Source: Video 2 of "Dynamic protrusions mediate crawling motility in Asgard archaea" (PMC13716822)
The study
The authors set up oxygen-free live microscopy of Asgard archaea, the closest known prokaryotic relatives of eukaryotes, to examine cell shape and behaviour. Earlier work showed that Candidatus Lokiarchaeum ossiferum has a central cell body with thin protrusions containing an actin homologue, Lokiactin.

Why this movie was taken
It is part of the basic description of untreated L. ossiferum, and films floating cells that come into contact with the bottom glass of a sealed, anoxic flow chamber. Imaging is upright phase contrast with a 100× oil objective; there is no stain or fluorescent marker. Two separate experiments are shown side by side, recorded at 4 s per frame (left) and 2 s per frame (right). Printed clocks (min:s) run from 00:00 to about 16:36. Scale bars 5 µm. The sample is an enrichment culture that also contains bacterial partners (Halodesulfovibriae, Spirochaetes); individual cells are not labelled in the frames.

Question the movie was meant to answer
What happens to the position and shape of L. ossiferum cells when they meet a glass surface, and over what time?

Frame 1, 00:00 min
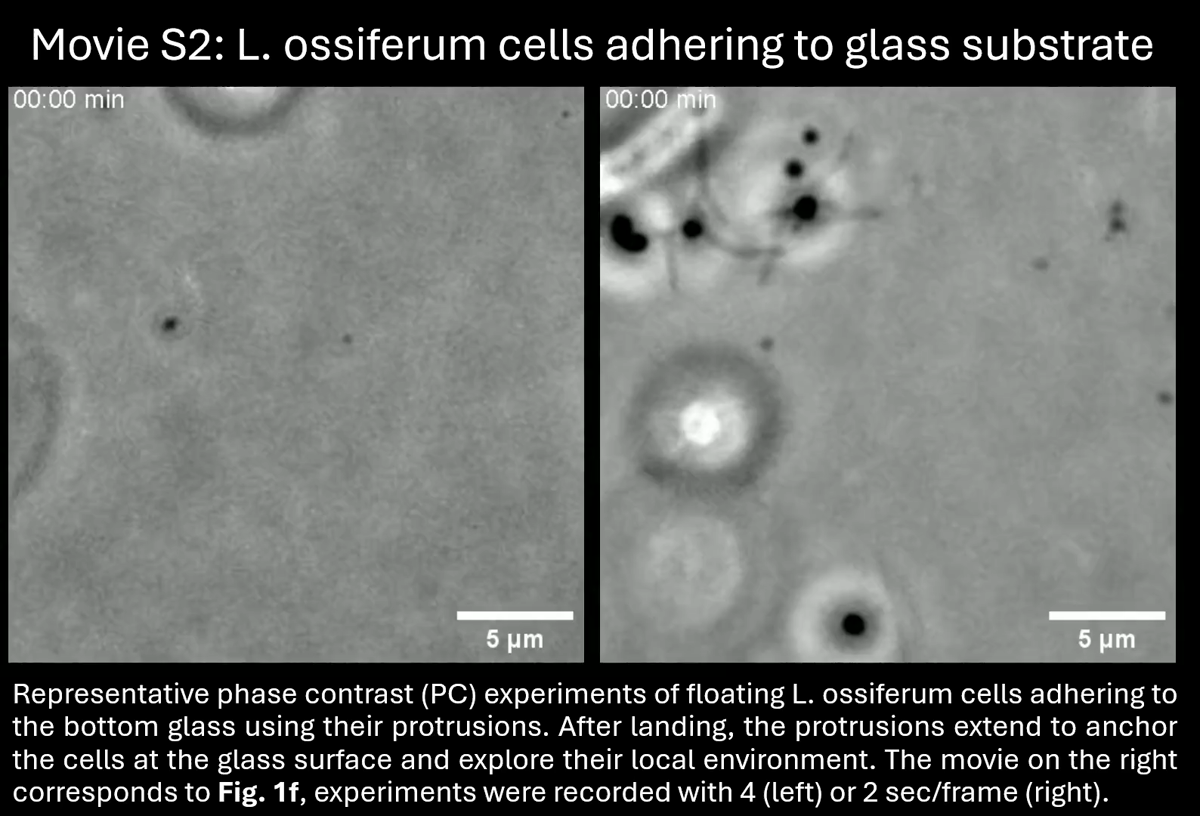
Candidatus Lokiarchaeum ossiferum, an Asgard archaeon, builds a compact cell body that sends out thin membrane-bound protrusions. Earlier work found the actin homologue Lokiactin inside them, so filaments probably support their shape, though unlabelled phase contrast cannot show this. The protrusions greatly extend the cell's reach and contact area at little cost in volume, which could help a slow-growing anaerobe hold onto surfaces or touch the bacterial partners it lives with. The experiment asks whether a drifting cell that meets glass merely settles there, or attaches and changes shape.

At the start, some cells appear to be still suspended while others already lie near the focal plane. In the right-hand experiment, a bright-centred body with a broad surrounding ring is probably a cell floating out of focus, so the ring's width overstates its size. Above it, compact, dense bodies are sharp, and thin processes a few micrometres long run out among them; these look like Lokiarchaeum protrusions, although bacteria share the culture and nothing identifies each body. The left-hand glass is almost bare apart from small particles, with defocused bodies only at the field's edges. One frame cannot show whether anything is attached; that requires loss of drift.

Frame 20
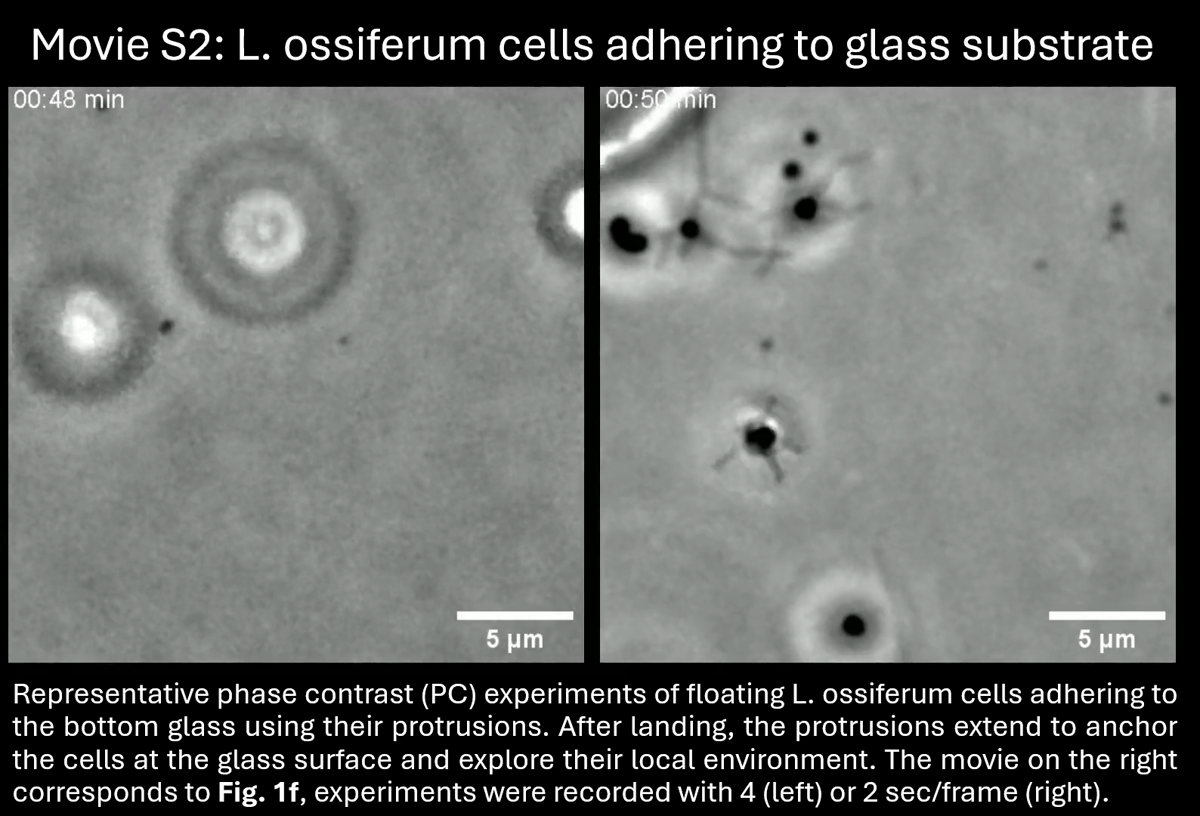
In the right-hand experiment, the floating Lokiarchaeum cell comes down to the glass, probably by slow sinking and Brownian motion, as nothing suggests it swims. It stays suspended through about 00:15, then its broad ring contracts and short spikes show around it by 00:30. By 00:35 it is already a dark, dense body in the focal plane, and at 00:50 it is just over 1 µm across with several protrusions reaching about 2 µm, confirming that the ring exaggerated its size. The protrusions appear as the cell enters focus, so at least some were probably carried down rather than grown on contact.

The cell is near the surface but not yet held: while in focus it jumps nearly 4 µm between 00:35 and 00:40, then comes partly back over the next 10 s. Such back-and-forth movement fits diffusion, and a jump longer than its visible protrusions argues against a tether. The neighbouring cluster and the lone dense body below it hold position, consistent with attachment.

On the left, cells drift in and move both toward and away from the focal plane; none has landed.

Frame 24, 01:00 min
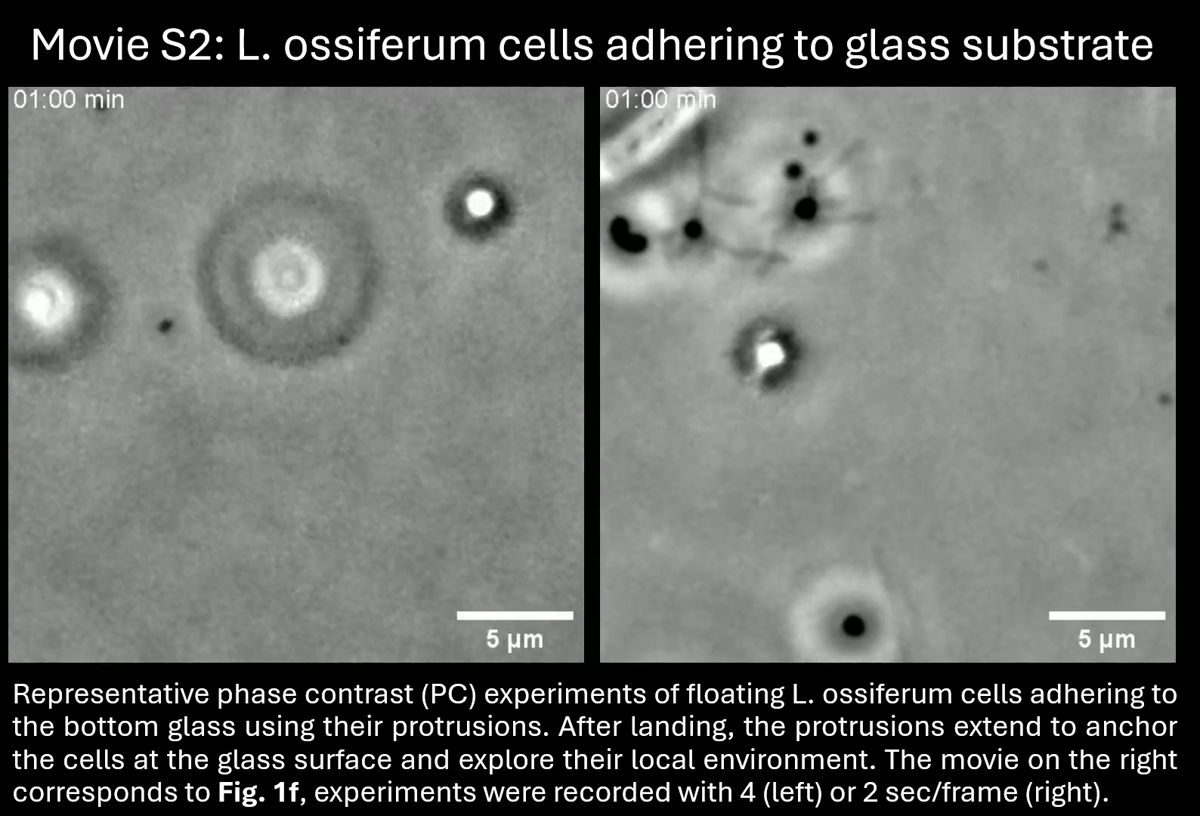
The Lokiarchaeum cell in the right-hand experiment loses its brief closeness to the glass, so reaching the surface has not yet anchored it. By 00:55 its dense body gives way to a bright centre speckled with dark dots, probably protrusions seen nearly end-on beneath a body that is rising or tumbling. By 01:00 the body is out of focus again, most likely above the glass, and about 3.5 µm nearer the attached cluster. Brownian motion can carry a micrometre-sized cell this far in 10 s, so neither swimming nor pulling by protrusions is needed. The excursion exceeds the roughly 2 µm reach of its visible protrusions, which weakens the loose-tether idea without excluding it. The cells of the cluster and the lone body stay put.

On the left, three suspended cells wander in different directions past stationary particles on the glass, which argues against a shared flow. The newest arrival shows a clearly shrinking ring, so it is approaching the focal plane, but none has landed.

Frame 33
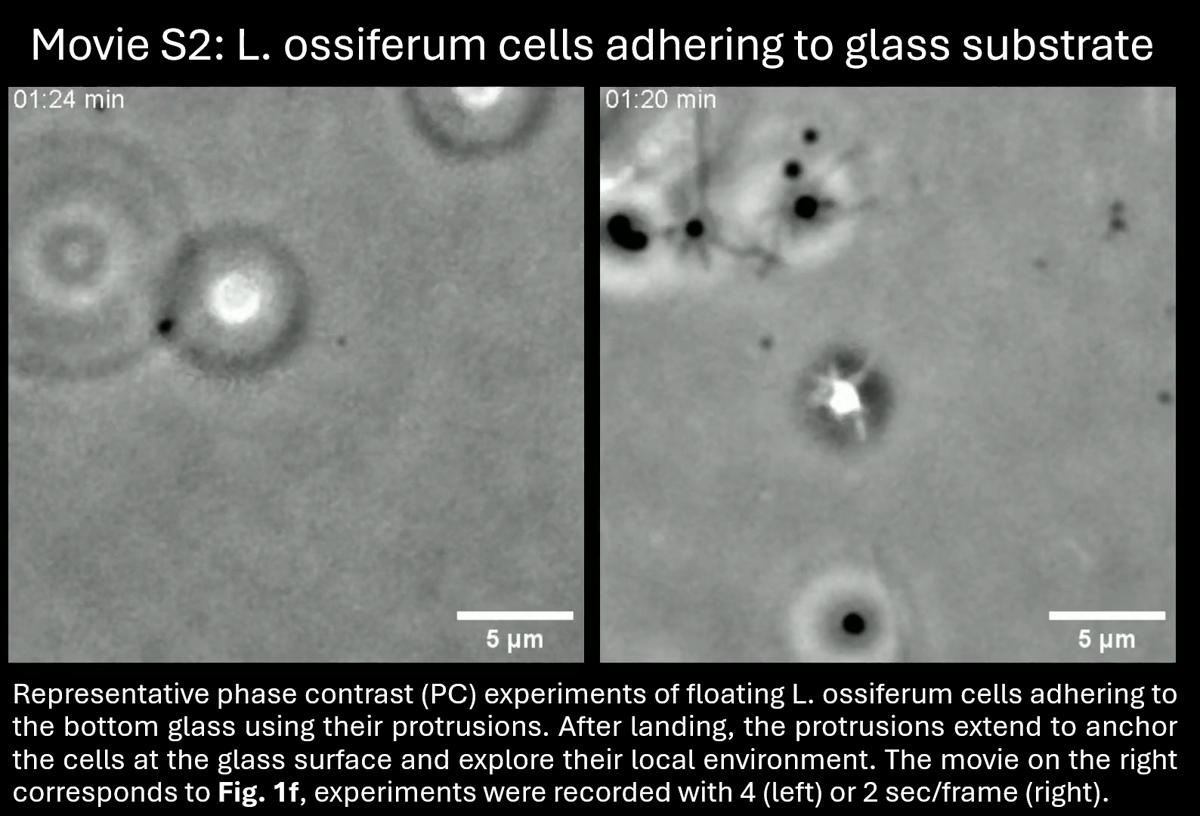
The Lokiarchaeum cell in the right-hand experiment is still exploring the space just above the glass, carrying a crown of protrusions all around its body. It nears the focal plane again at 01:10, when dark spokes surround a small bright centre, then loses focus with several processes reaching nearly 2 µm. This radial layout supports reading the earlier dots as protrusions and may let some touch glass whichever way the cell tumbles. After a jump of almost 3 µm away from the cluster between 01:10 and 01:15, the body shifts only about 0.3 µm by 01:20. A protrusion may have caught the surface, but one short pause also fits Brownian motion. The cluster cells and the lone body remain fixed.

On the left, the cell nearest focus retreats, its ring widening steadily as it drifts out of view. The other two pass so close in projection that their identities become uncertain; neither has landed.

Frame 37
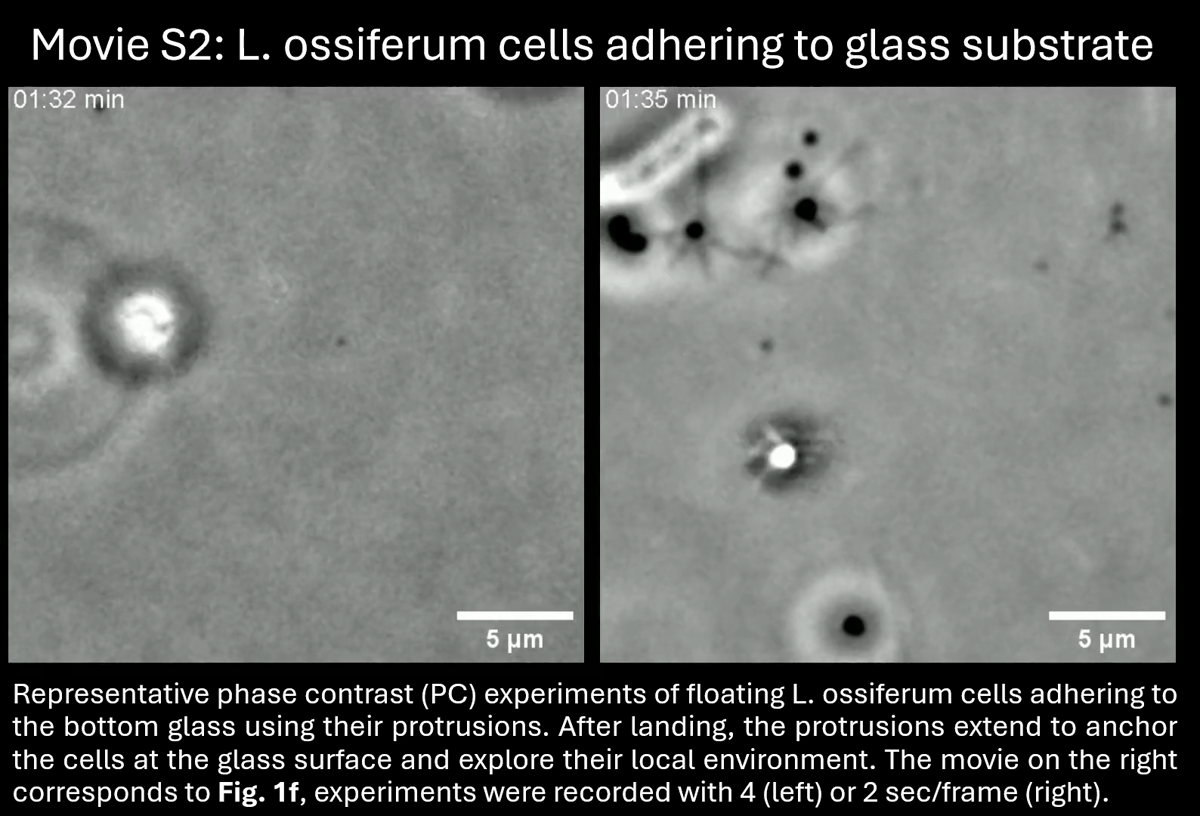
The Lokiarchaeum cell in the right-hand experiment is still unanchored, and the pause I noted at 01:20 did not last. It moves about 1 µm and defocuses by 01:25, stays blurred through 01:30, then jumps nearly 3 µm farther from the cluster and refocuses by 01:35, with short, spiky protrusions around a bright centre. Fresh contacts with the glass, if any, are therefore weak or short-lived, while the cluster cells and the lone body stay fixed. An elongated body sharpening beside the cluster is probably a drifting bacterial partner, though its identity is unproven.

On the left, one suspended cell travels about 4 µm in 8 s as its ring shrinks, so it is probably descending. It passes over a stationary particle, whose overlap could explain part of the dark mottling in its centre; this is not yet evidence of protrusions. The two other cells drift toward or beyond the field edges, and none has landed.

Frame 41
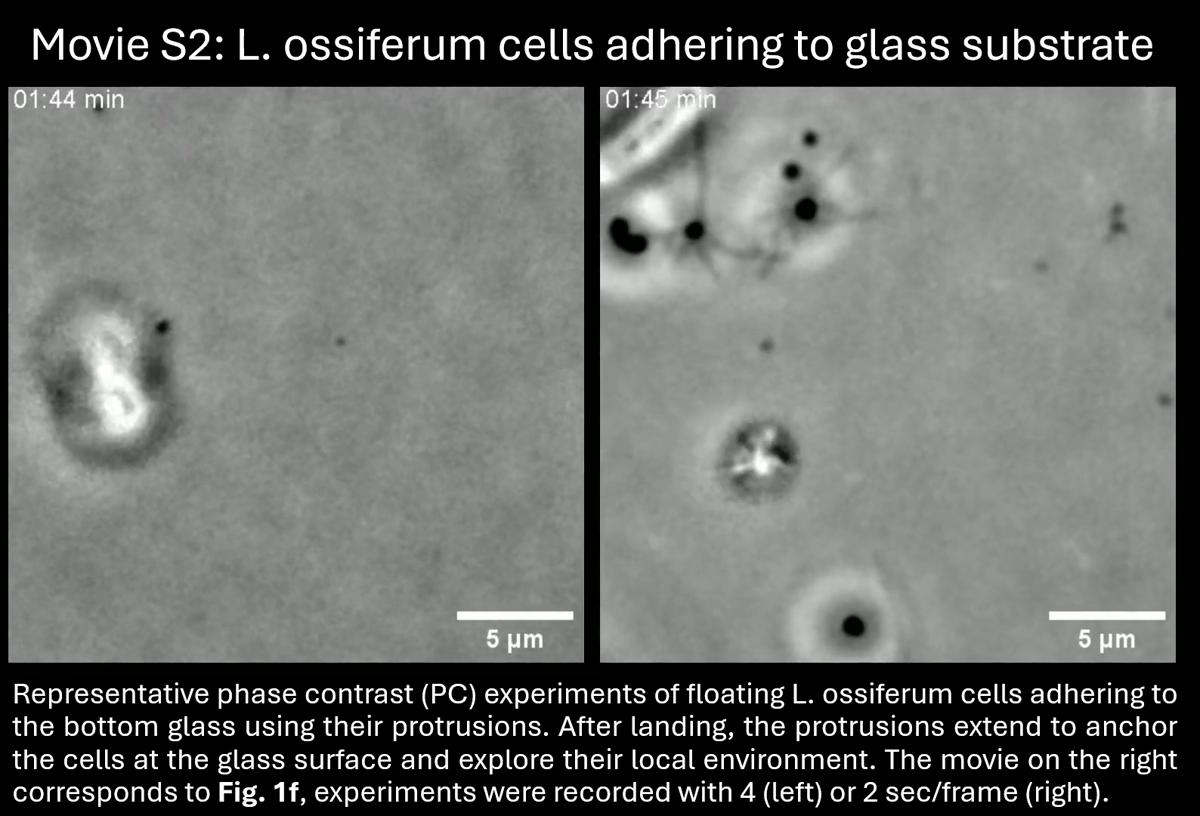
The Lokiarchaeum cell in the right-hand experiment now stays close to the glass but is still turning and sliding. It moves about 1.5 µm by 01:40 and 0.8 µm by 01:45, less than its earlier 3 µm jumps. Its compact bright centre breaks into a star crossed by dark processes, probably because the cell tumbles and brings different protrusions into view. Smaller steps could mean drag near the surface or fleeting protrusion contacts, but the cell is not yet anchored. In the attached cluster, a straight process about 4 µm long becomes clearer as the elongated neighbour shifts away, so it was more likely unmasked than newly grown.

On the left, the descending cell has moved off the stationary particle and, by 01:36, lies beside a second cell that is also coming closer to focus. At 01:44 two bright lobes about 3 µm apart share one dark surround. They are probably these two cells, but overlap in projection, physical linkage or a single tumbling elongated body all remain possible. Neither has landed.

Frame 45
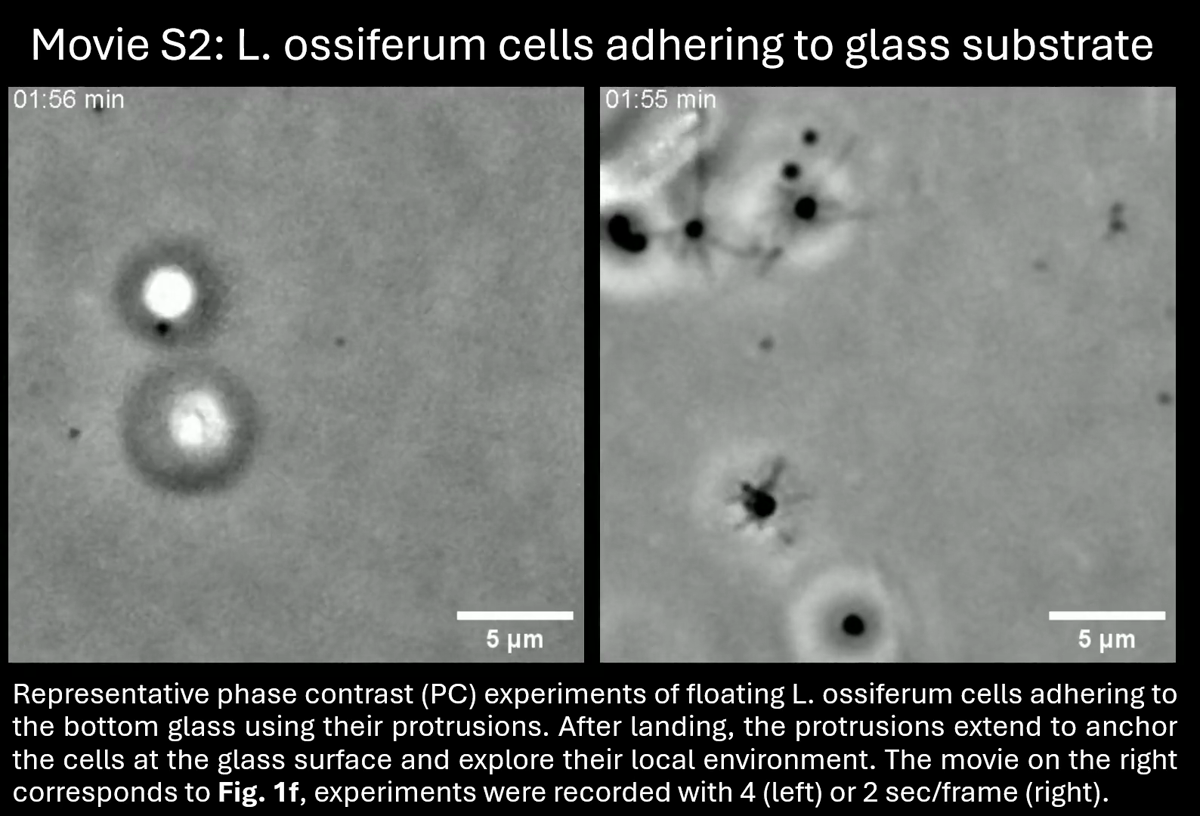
The Lokiarchaeum cell in the right-hand experiment comes back down into the focal plane, so it is probably at or just above the glass, but its body is still moving. By 01:50 the star has resolved into a dense body with processes, and it remains sharp at 01:55, when several spikes up to about 2 µm long fan out mainly away from the lone attached body. The cell still shifts about 1.7 µm and then 2 µm in successive 5 s steps as its fan turns, so the protrusions may be touching glass without holding it. A similar sharp phase at 00:50 ended in escape.

On the left, the two-lobed object separates into two differently defocused bodies, making a single elongated cell unlikely. They stay about 5.6–5.8 µm apart from 01:48 to 01:56 and shift together during the first 4 s, which hints at a protrusion link, though chance is possible and no link is visible. The smaller-ringed cell nears focus at 01:52, then retreats; neither has landed.

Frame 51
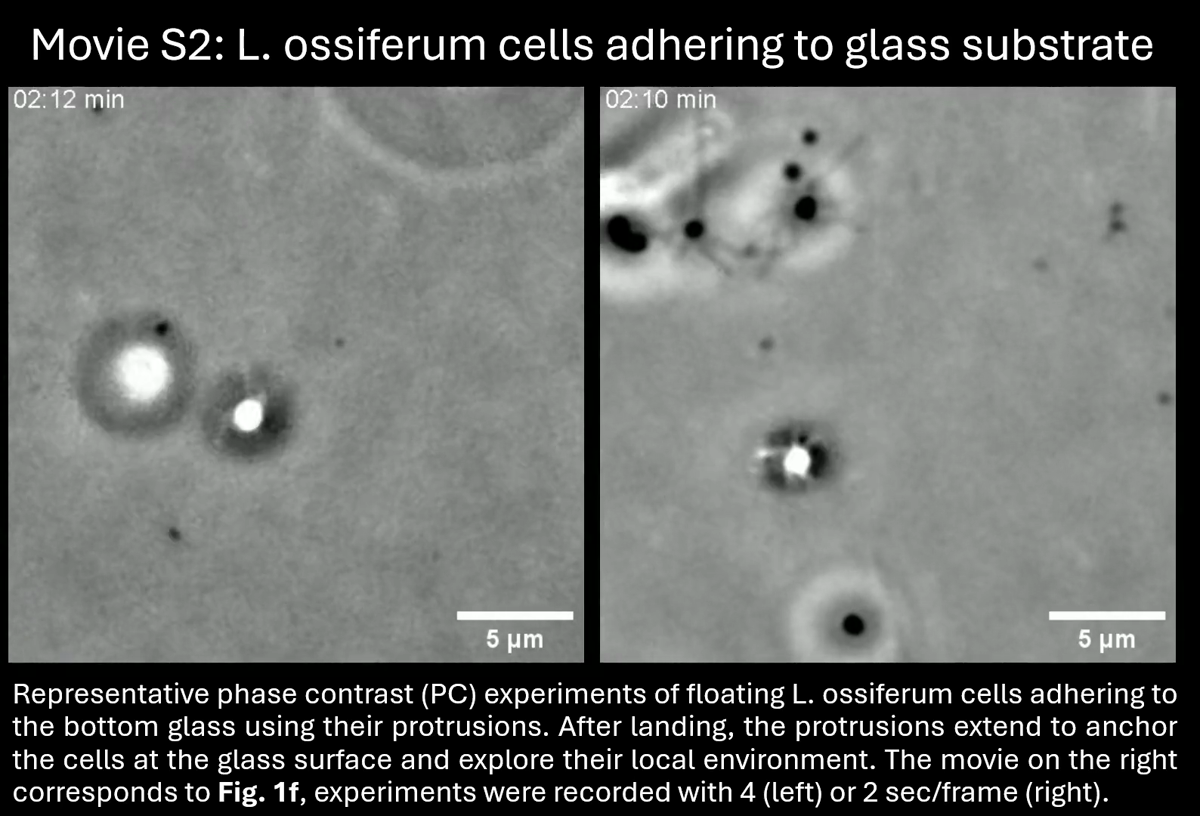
The Lokiarchaeum cell in the right-hand experiment again fails to anchor. Its sharp, dense body is replaced by 02:00 with a bright centre and radiating protrusions, so it has probably moved back out of the focal plane. It then travels about 1.9, 1.6 and 2.2 µm in successive 5 s steps, ending nearer the attached cluster. As at 00:50, reaching the glass with protrusions already out is not enough to hold it. The cluster's bodies and the lone cell stay in place, although some fine processes in the cluster look rearranged, probably by bending or swinging.

On the left, the two suspended cells exchange depths. The upper one approaches focus until about 02:04 and then retreats, while the lower one keeps approaching. By 02:12 the latter has faint radial streaks, the first hint of protrusions here. Their separation falls from about 6 to 3.8 µm, then widens to 5 µm as they swing past each other, which weakens the protrusion link I suggested and rules out a rigid one. Neither has landed.

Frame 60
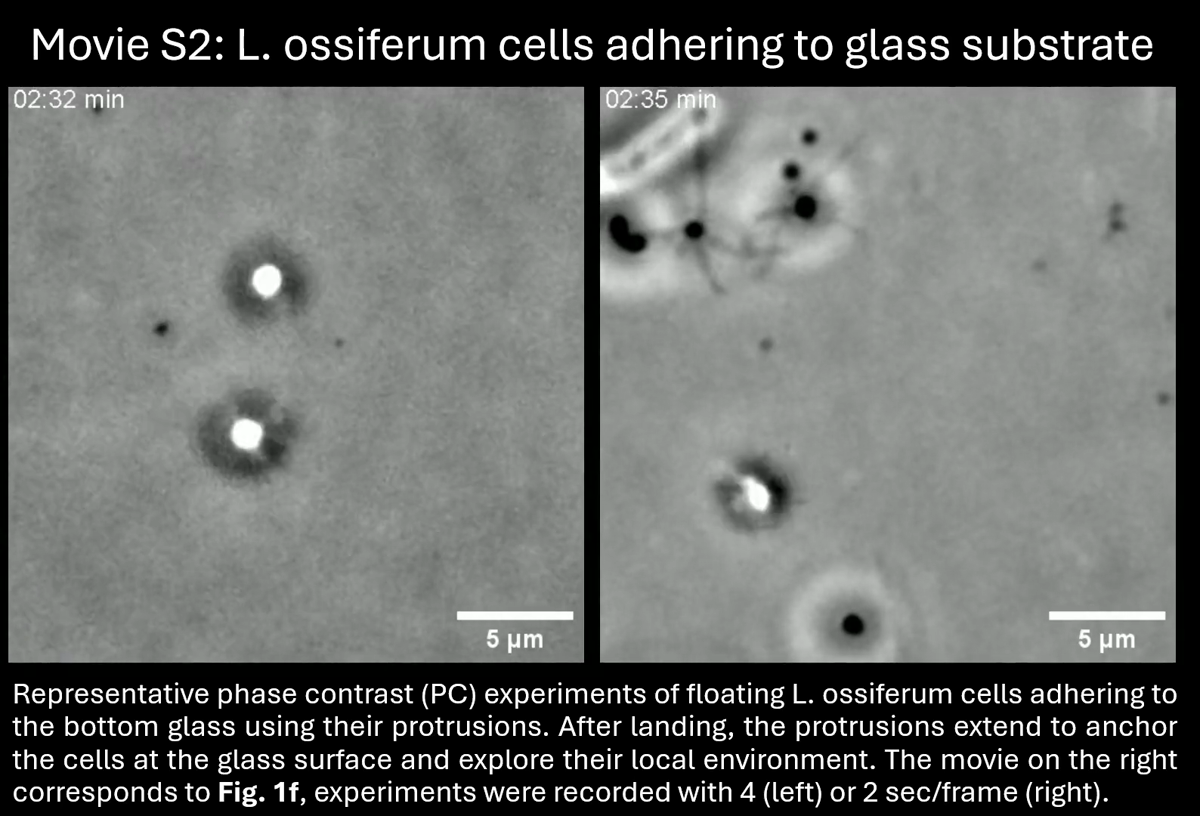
The Lokiarchaeum cell in the right-hand experiment makes another brief approach to the glass without anchoring. By 02:20 its bright centre gives way to sharp dark dots and short processes, probably protrusions seen from several angles as the cell reaches the focal plane. It blurs again from 02:30, having kept moving about 0.6–1.9 µm every 5 s. In the cluster, a body that stays fixed shows a curved, roughly 2.5–3 µm process now pointing more toward open glass. The process has probably swung or bent, so an anchored body can keep mobile protrusions, though growth is not excluded.

On the left, the lower cell comes near enough to focus at 02:16 to show dark spokes and a fine process about 2 µm long, strengthening its identification as Lokiarchaeum. The two cells then overlap in projection, closing from nearly 6 to under 2 µm in 4 s, so their identities become uncertain. They separate to about 6.6 µm by 02:32, suggesting a passing encounter with no lasting adhesion; neither has landed.

